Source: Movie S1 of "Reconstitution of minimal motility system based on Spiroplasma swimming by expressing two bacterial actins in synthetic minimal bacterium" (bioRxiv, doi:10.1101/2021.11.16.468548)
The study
The authors take genes from Spiroplasma eriocheiris, a wall-less bacterium that infects crustaceans, and put them into JCVI-syn3.0B (syn3B), a bacterium with a reduced, chemically synthesized genome derived from Mycoplasma. They then examine cell shape and behaviour. The genes encode the cytoskeletal protein fibril, five classes of the bacterial actin MreB, and one non-annotated conserved protein.

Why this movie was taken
It is the basic side-by-side comparison of three strains. Left panel: S. eriocheiris. Middle panel: the original syn3B, without added genes. Right panel: syn3Bsw, which is syn3B with all seven Spiroplasma genes inserted into its genome as one DNA fragment by Cre/loxP, behind an active syn3B promoter (Ptuf). The imaging is phase-contrast light microscopy, with no fluorescent marker. It plays in real time for about 5 s (147 frames); the printed clock runs from 0.0 to 4.9 s. Scale bar 5 µm.

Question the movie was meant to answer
What shapes do the cells of each strain have, do they move and if so how, and how does syn3Bsw compare with the other two strains?

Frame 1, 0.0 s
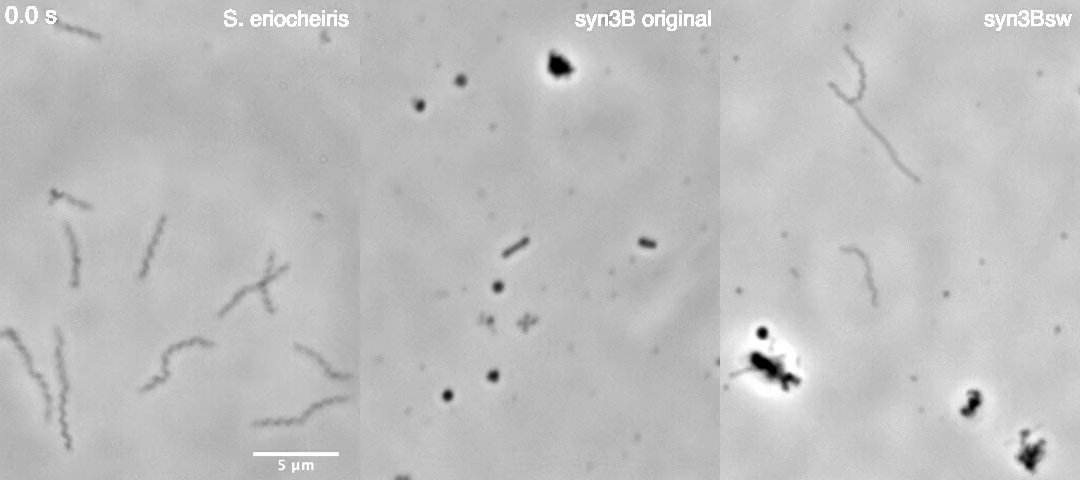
Three wall-less bacteria are compared here to ask whether a small set of cytoskeletal genes can give a minimal cell a helical shape and make it swim. In other work on Spiroplasma, an internal ribbon containing fibril and MreB proteins runs along the membrane and holds the cell in a helix. Swimming is thought to come from switches of helix handedness: the kink between left- and right-handed segments travels along the body, rotating it and pushing against the liquid without flagella. MreB ATPase activity probably drives the switch.

S. eriocheiris shows the native state: slender cells several micrometres long with a regular fine zigzag, the projection of a helix, and some are sharply bent, possibly at kinks. Original syn3B, lacking this ribbon, forms mostly compact spheres under 1 µm, plus a few short rods and small clusters. In syn3Bsw, some cells are drawn out into thin filaments. One curved cell about 4 µm long has faint undulations, and a longer, branched-looking form may be overlapping or joined cells. Dense clumps and a round body show that the population is mixed.

The added proteins therefore seem to reshape at least some cells. A single frame cannot show whether they generate force; that requires bends that change or travel faster than Brownian jostling.

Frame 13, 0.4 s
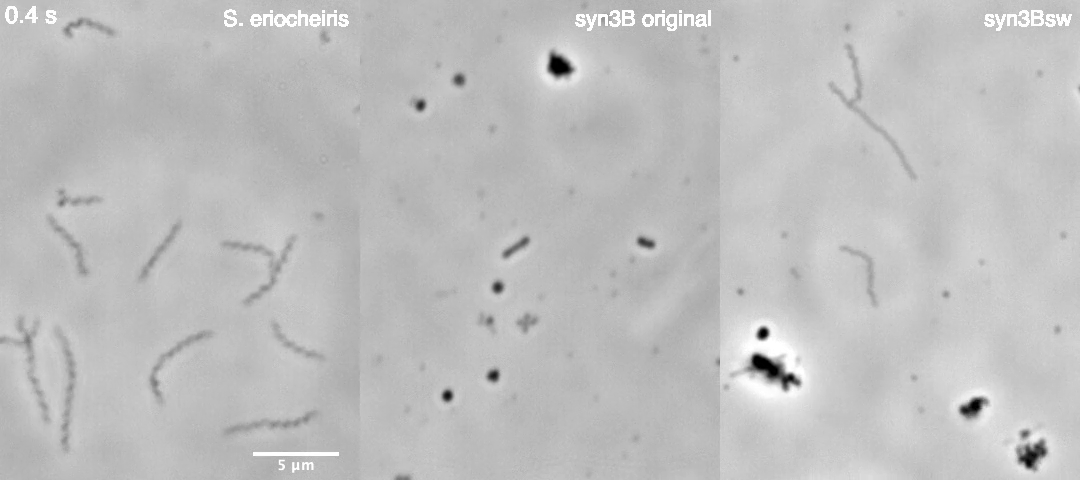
S. eriocheiris is generating force: its cells reshape and advance within tenths of a second. One cell carries a bend from mid-body to its rear end while the whole cell shifts about 1.7 µm the other way, roughly 4 µm/s. This is what a travelling kink between opposite-handed helical segments would produce, although handedness itself cannot be read here. Nearby, an S-shaped cell unfolds into an arc, and one of the crossed cells folds sharply.

Original syn3B spheres and rods keep their shape and barely move. They wander by only hundredths of a micrometre, far less than free 1 µm bodies should diffuse, so they are probably stuck to the glass. They show no shape change, but they do not give a Brownian baseline for free cells.

In syn3Bsw, the curved filament's smooth bend repeatedly sharpens into a corner and relaxes, and the branched form's hooked arm straightens, with almost no net displacement. A nearby clump also turns and changes outline. The added proteins are probably driving this, perhaps through local switches in ribbon twist, but a thin flexible filament also bends thermally. A bend that travels or recurs in a directed way would be stronger evidence.

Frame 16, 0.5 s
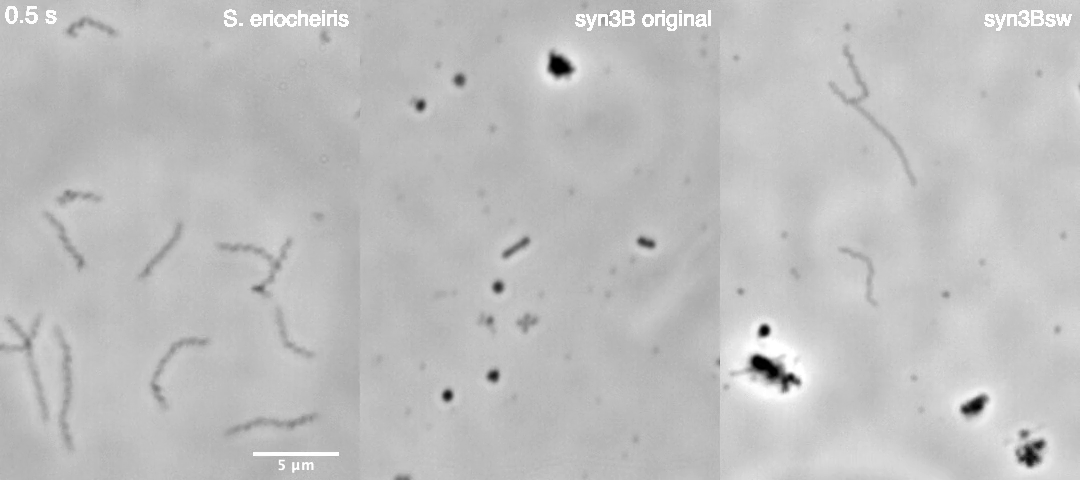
The syn3Bsw filament is now bending at more than one place along its body. Its mid-body corner relaxes into a smooth arc and re-forms within about 0.1 s, while a reverse bend sharpens near the lower end and persists, leaving the cell stepped. Separate, abrupt bends suggest local changes in the internal ribbon rather than one passive sway. They are probably driven by the added proteins, but thermal bending is not excluded, and I cannot follow one bend travelling from end to end. The cell still gains almost no ground. The long arm of the branched form also bows.

S. eriocheiris couples bending to displacement more effectively. A curved cell near the crossed pair forms an angular bend in its lower half while its upper end advances about 1 µm, and one of the crossed cells folds back sharply at its lower end. Another cell shifts about 0.4 µm roughly along its axis. Original syn3B stays rigid and essentially in place.

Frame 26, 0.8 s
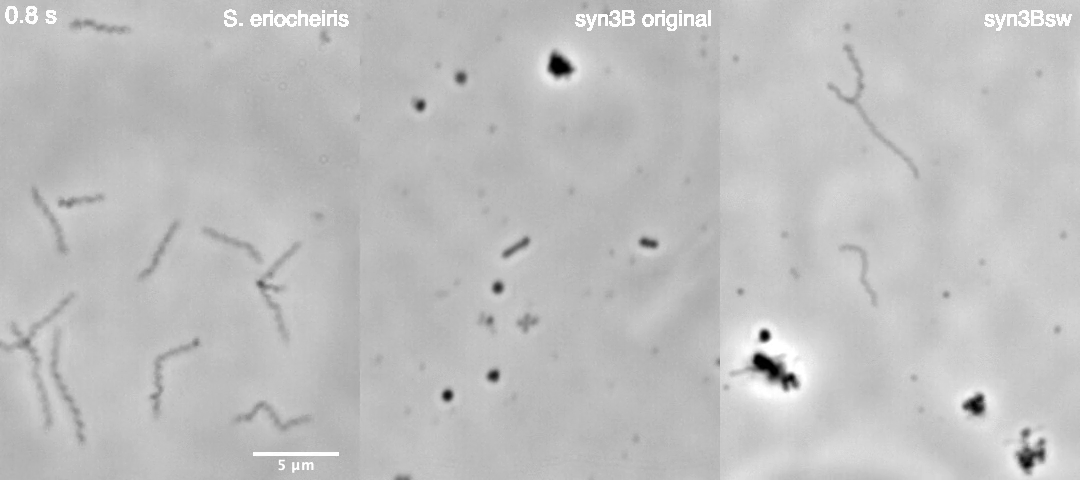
S. eriocheiris repeats the link between a bend moving rearward and forward movement, so this looks like its swimming stroke rather than passive bending. The cell below the crossed pair loses the bend in its lower half toward its trailing end as it advances about 1.8 µm. Another cell, upper left, develops a corner, straightens and gains about 1.4 µm in the same 0.3 s. Both are moving at roughly 5 µm/s. The lowest cell instead folds into several corners, probably multiple handedness boundaries, with little net travel, so bending alone does not guarantee progress.

In syn3Bsw, the filament's reverse bend appears to shift about 1 µm from near the lower end toward mid-body, while its upper part becomes a hook. This is the first hint of a travelling bend, though local relaxation and re-formation could look the same. The cell stays in place, so any force is not yet producing effective swimming. The branched form's long arm straightens, then becomes wavy. Original syn3B remains rigid and nearly stationary.

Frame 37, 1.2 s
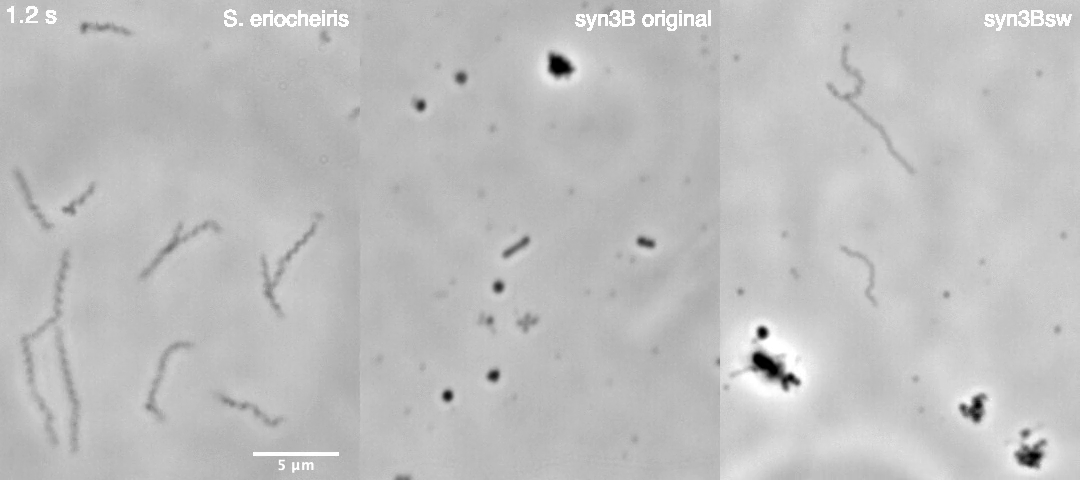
S. eriocheiris now shows the stroke clearly: a bend passes rearward along the body while the cell threads forward through it. In the lower-left cell, a bend starts near the front, slips back about 1 µm through the liquid, then stays almost fixed. The segment ahead of it lengthens from roughly 1 to 4 µm, the leading end gains about 2.5 µm, and the tail is drawn toward its neighbour. The segment ahead shows a bold zigzag and the segment behind a fainter one, as expected if the two are in different helical states, although tilt could contribute. This fits a handedness boundary running down the body and screwing the helix forward. The cell left of the crossed pair does the same, its rear end advancing about 3 µm in 0.4 s. The lowest cell also unfolds its corners and shifts about 1.4 µm, so its earlier stall was temporary.

In syn3Bsw, the filament's reverse bend fades into an arc, then a new one appears near the lower end. This weakens my hint of a travelling bend and favours local re-formation. The branched form's short arm crumples within about 0.1 s, again without net travel. Original syn3B remains rigid.

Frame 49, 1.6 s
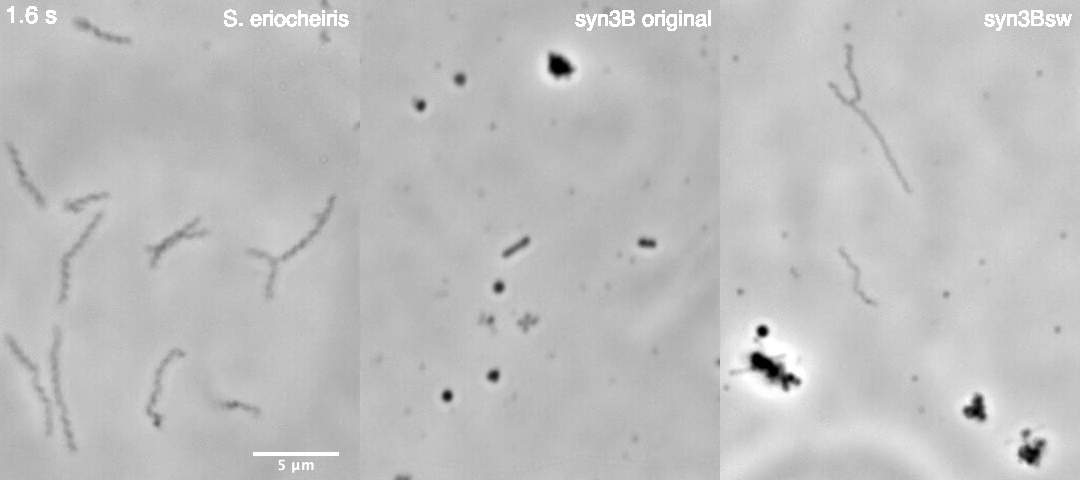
S. eriocheiris repeats its stroke within one cell. The lower-left swimmer frees its tail from its neighbour, then threads through a second bend that stays nearly fixed in the liquid from its formation. The segment ahead lengthens from about 2 to 3.5 µm, and the front gains about 3 µm in 0.4 s. The striping now reverses: the new front segment looks smoother, while the rear one keeps the bold zigzag. This is what a second boundary switching the helix back would give, though handedness itself is not resolved. Because the new segment points at an angle to the old axis, the bend also turns the cell. Successive boundaries launched from the leading end would explain this zigzag course. The lowest cell appears shorter, probably because part of it has tilted out of focus.

In syn3Bsw, the filament's upper hook straightens while its lower bend sharpens and stays in place, leaving the upper end nearly stationary. The branched form's crumpled short arm unfolds, and its long arm's tip shifts about 1 µm, but the other ends hardly move. This favours local reshaping, probably by the added proteins, over propulsion by a travelling bend. Original syn3B still only jitters.

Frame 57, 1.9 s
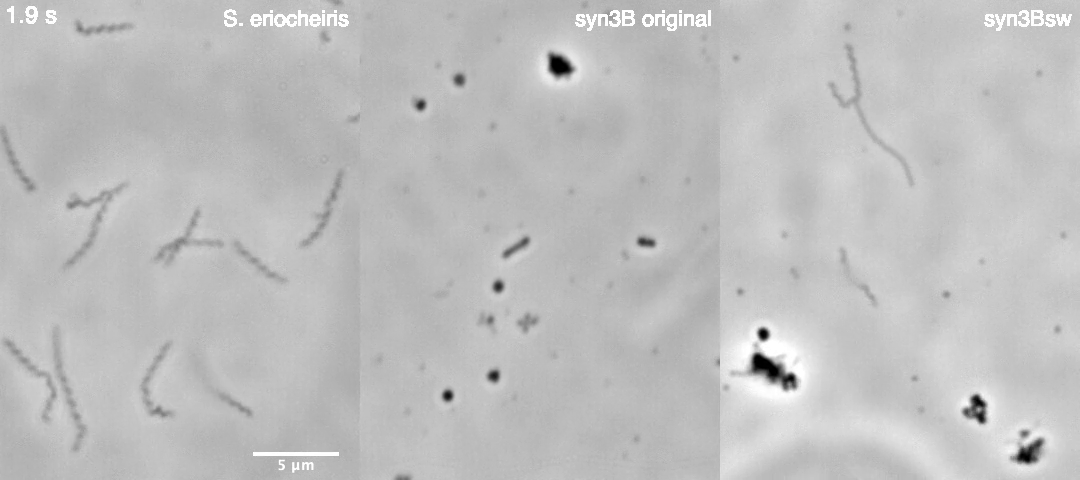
S. eriocheiris completes a stroke here: a bend runs off the cell's trailing end, leaving it almost straight. In the swimmer left of the crossed pair, the tail is drawn up to where the bend stood, while the front gains about 2 µm in 0.3 s. This is expected if a handedness boundary travels the full body length and resets it to one helical state. The front then reaches a short hooked cell, which has stayed in place since the start, and begins to bend and cross it. The hooked cell right of the crossed pair straightens within about 0.1 s, and its former neighbour moves about 1.5 µm away. The lowest cell's blurred extension lengthens, supporting the idea that part of it was tilted out of focus.

In syn3Bsw, the filament flattens into an arc, then regains a weaker corner, with both ends nearly fixed. The branched form's long arm bows gradually into an S, and its short arm kinks again. These shape changes, probably protein-driven but possibly partly thermal, still produce no clear swimming. Original syn3B remains rigid.

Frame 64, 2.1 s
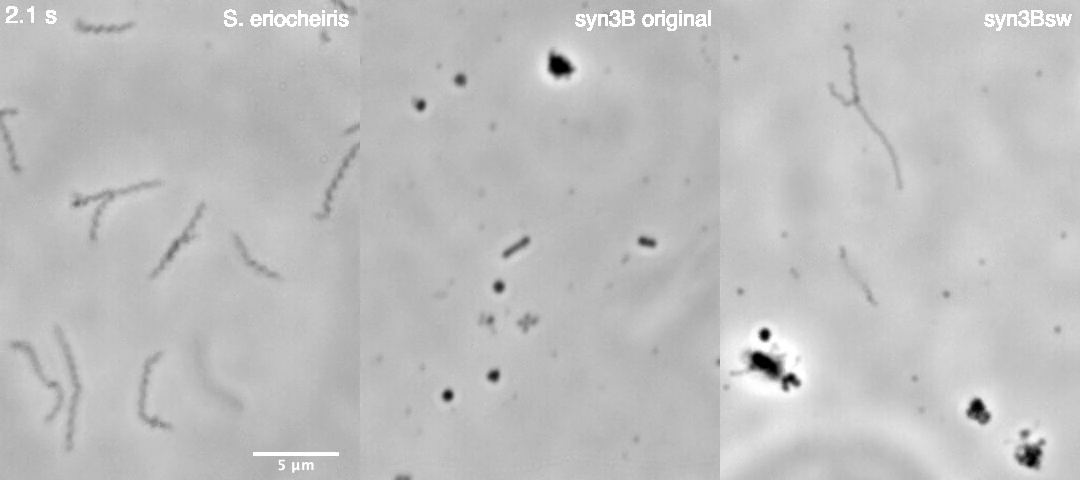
S. eriocheiris continues its stroke at higher speed, with several cells drawing their tails through bends at once. In the swimmer left of the crossed pair, now lying across the short hooked cell, the tail segment shortens from about 5 to 3 µm while the front gains about 2 µm in just over 0.2 s, roughly 8 µm/s. The bend between them stays in place, as expected if a handedness boundary runs rearward as fast as the cell advances. In the crossed pair, one cell's side arm withdraws in the same way until both cells lie along one line. The right-hand cell travels about 2 µm along its axis as a brief bend leaves its tail. The lowest cell only blurs, probably leaving focus.

In syn3Bsw, the filament loses its corner within about 0.1 s and looks nearly straight, with its ends fixed. Because a body about 4.2 µm long now spans only 3.6 µm and its middle blurs while the tips stay sharper, part of it has probably bowed out of focus. The branched form's long arm relaxes from an S into an arc, its tip swinging sideways about 0.7 µm. Both remain reshaping without propulsion. Small clumps also turn or change outline, whereas original syn3B stays rigid.

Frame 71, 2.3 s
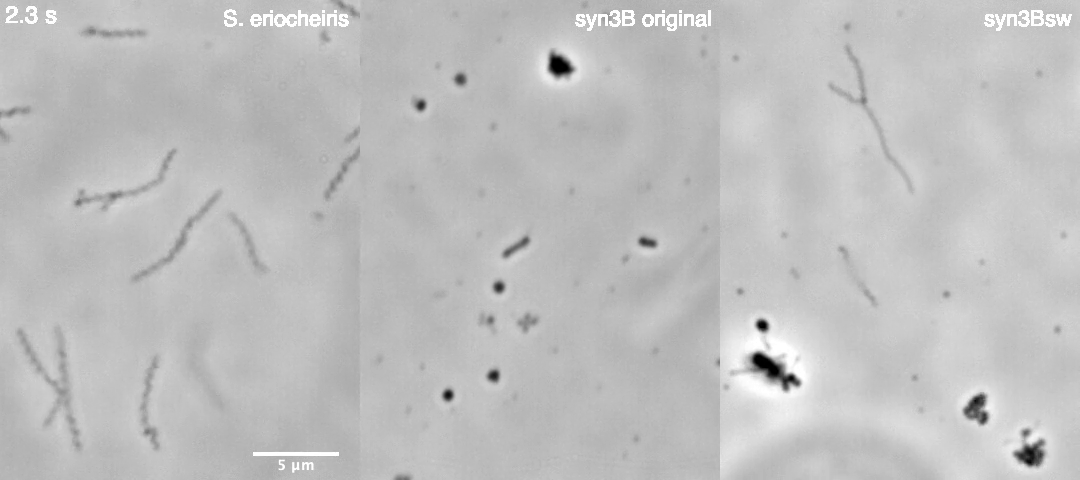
S. eriocheiris can start a new stroke before the previous one has finished. In the swimmer left of the crossed pair, a bend appears near the front and about 2 µm of cell extends through it at a new angle, while the old tail arm is still being drawn in across the short hooked cell. Two handedness boundaries probably share this body, so propulsion overlaps with steering. At the far left, a cell leaving the field makes a hairpin turn: its front re-enters as a lengthening arm while its tail withdraws toward the same point. The crossed pair's outer ends move apart by about 1 µm each, as expected if the two cells are swimming past each other in opposite directions. The hooked cell at lower right straightens its lower end.

In syn3Bsw, the branched form's kinked short arm straightens, and its long arm swings about 0.7 µm while straightening, again with no travel of the whole cell. The single filament keeps a shallow bend and fixed ends. A round body moves about 0.5 µm away from the large clump, with the thin thread seen earlier between them visible again. A filamentous cell may be pushing or tethering it, but drift or Brownian motion could also explain this. Another clump opens or turns. Original syn3B remains rigid.

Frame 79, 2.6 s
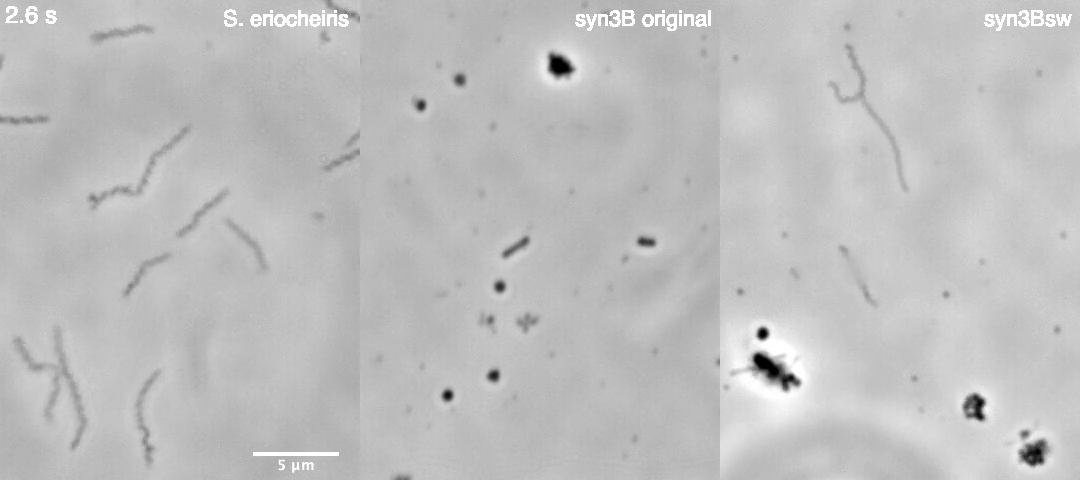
S. eriocheiris now clearly has two bends in one body. The swimmer left of the crossed pair forms a new corner near its front, and about 2.6 µm of cell extends through it. The older bend lies about 2 µm behind. Only about 1 µm of the swimmer's tail can remain beyond it; most of what trails there is the short hooked cell, which still overlaps it. This supports overlapping strokes, with new handedness boundaries probably starting at the leading end. The crossed pair separates, leaving a gap of about 1 µm, which confirms two cells passing each other in opposite directions. In the lower-left pair, one cell folds sharply.

In syn3Bsw, the branched form's short arm folds into a hook and its upper arm becomes wavy, while the long arm bows with little tip travel. The filament's lower bend briefly sharpens, then relaxes. The thread by the large clump folds in or leaves focus before the round body returns about 0.5 µm toward it. This reversal weakens the pushing idea; a flexible tether or Brownian motion is likelier. Original syn3B remains rigid.

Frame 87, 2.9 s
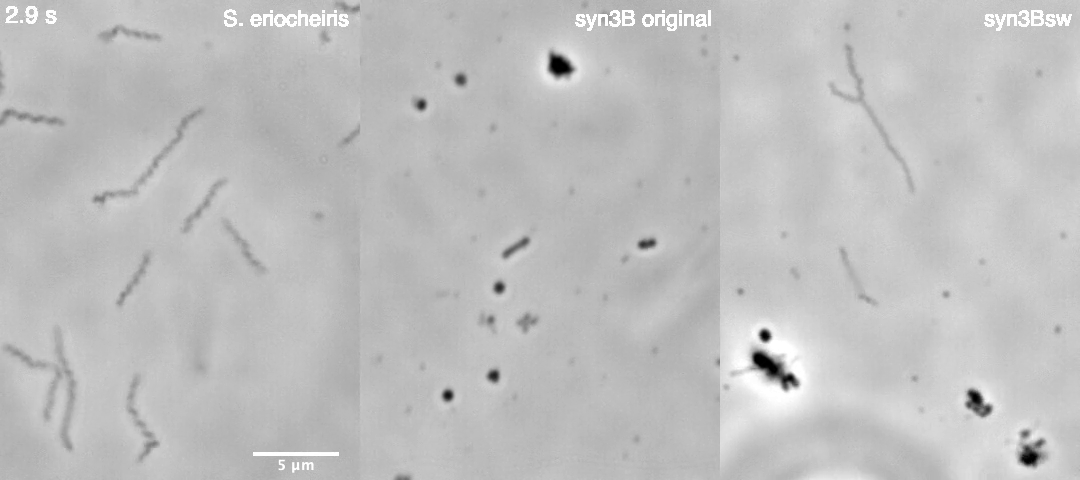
S. eriocheiris is mostly clearing bends in this interval, several cells returning toward one straight helix. In the swimmer left of the crossed pair, the front corner opens out, so its two forward segments align and the front gains about 1.4 µm. Its older bend remains as a corner where its short tail end still overlaps the hooked cell. The front bend may have spread out or been rotated out of view in projection. The lower of the formerly crossed cells draws in its trailing arm and straightens, widening their gap to roughly 2.4 µm. The lowest cell instead gains corners and hooks its lower end.

In syn3Bsw, the filament's lower bend sharpens into a corner, then shifts about 0.4 µm toward the nearby tip within 0.1 s. Because it had relaxed and re-formed just before, this is weak evidence of travel, and both ends stay fixed. The branched form's arms straighten together without propulsion. A clump narrows and turns, perhaps pulled by flexing cells or by Brownian rotation. Original syn3B stays rigid, one short rod merely tilting.

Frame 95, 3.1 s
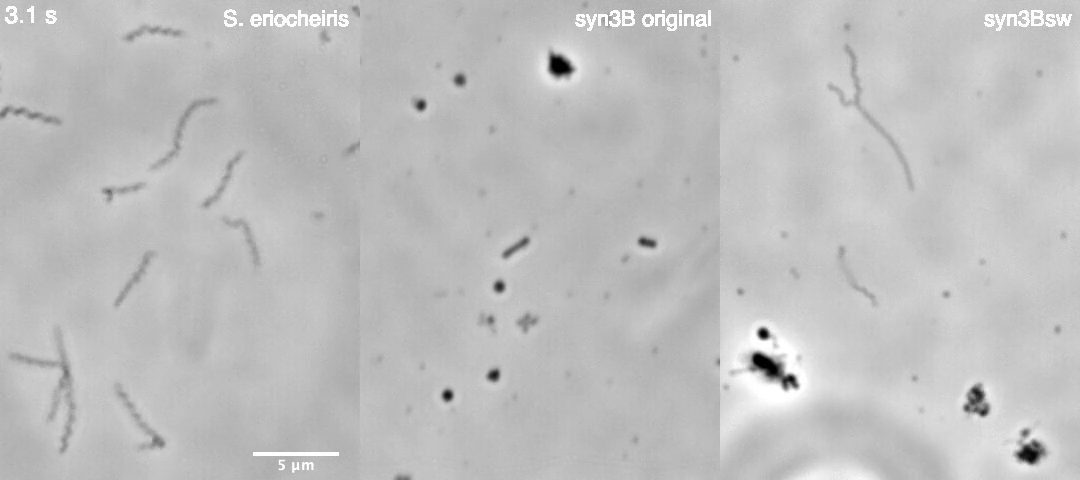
S. eriocheiris pulls clear of a neighbour here: the long swimmer left of the crossed pair slides off the short hooked cell it had been lying across, and a gap opens at the corner. The hooked cell, about 2.5 µm long, stays behind in place. The freed swimmer is about 6 µm long, enough to account for both bends seen at 2.3–2.6 s, so overlapping strokes in one body remain supported. It still bends as it swims, forming an S while its front gains about 1 µm. The upper formerly crossed cell also gains nearly 2 µm as a bend passes near its trailing end.

In syn3Bsw, the filament's corner shifts progressively about 0.8 µm from near its lower tip toward mid-body, then spreads into an arc as the upper end hooks. This is better evidence for local bend travel, though opposite to the previous shift, and both ends barely move. The branched form's long arm bows without propulsion; a clump abruptly opens or turns. Original syn3B remains rigid.

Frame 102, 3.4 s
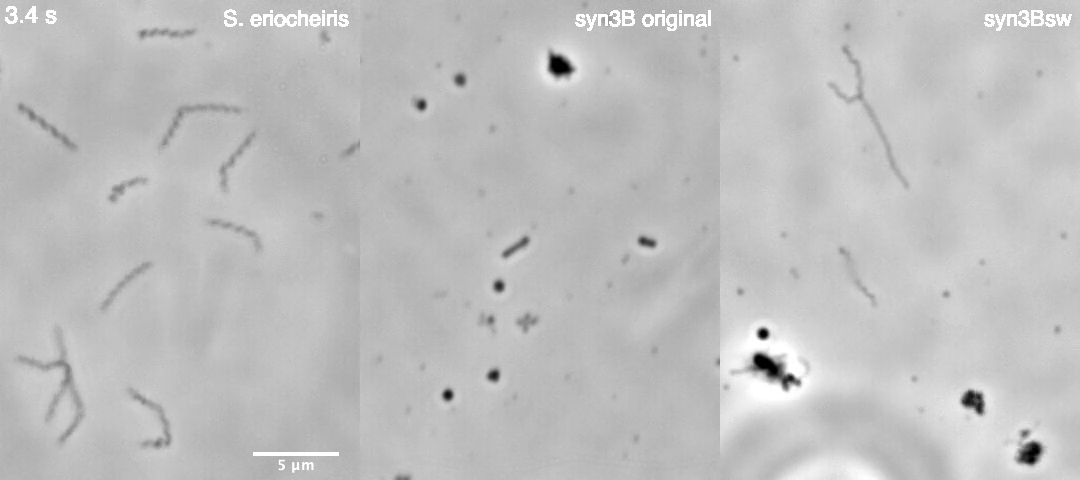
S. eriocheiris completes a full stroke in one isolated cell. In the far-left cell, a bend forms near the leading end, passes rearward and runs off the tail within about 0.3 s. The cell is left straight on a new heading, its front having moved about 2 µm. The long swimmer freed from the short hooked cell threads through a fixed corner: the segment ahead lengthens from about 2 to 3.5 µm as the tail arm shortens by a similar amount. With the overlap gone, this is cleaner support for a handedness boundary travelling down a single body.

In syn3Bsw, the filament's corner relaxes, then re-forms at about the same mid-body site while both ends stay fixed, favouring local switching or thermal flexing over sustained bend travel. The branched form's long arm straightens without propulsion. A thin thread arcs out beside the large clump, probably a flexing filamentous cell, and a smaller clump compacts or turns. Original syn3B remains rigid.

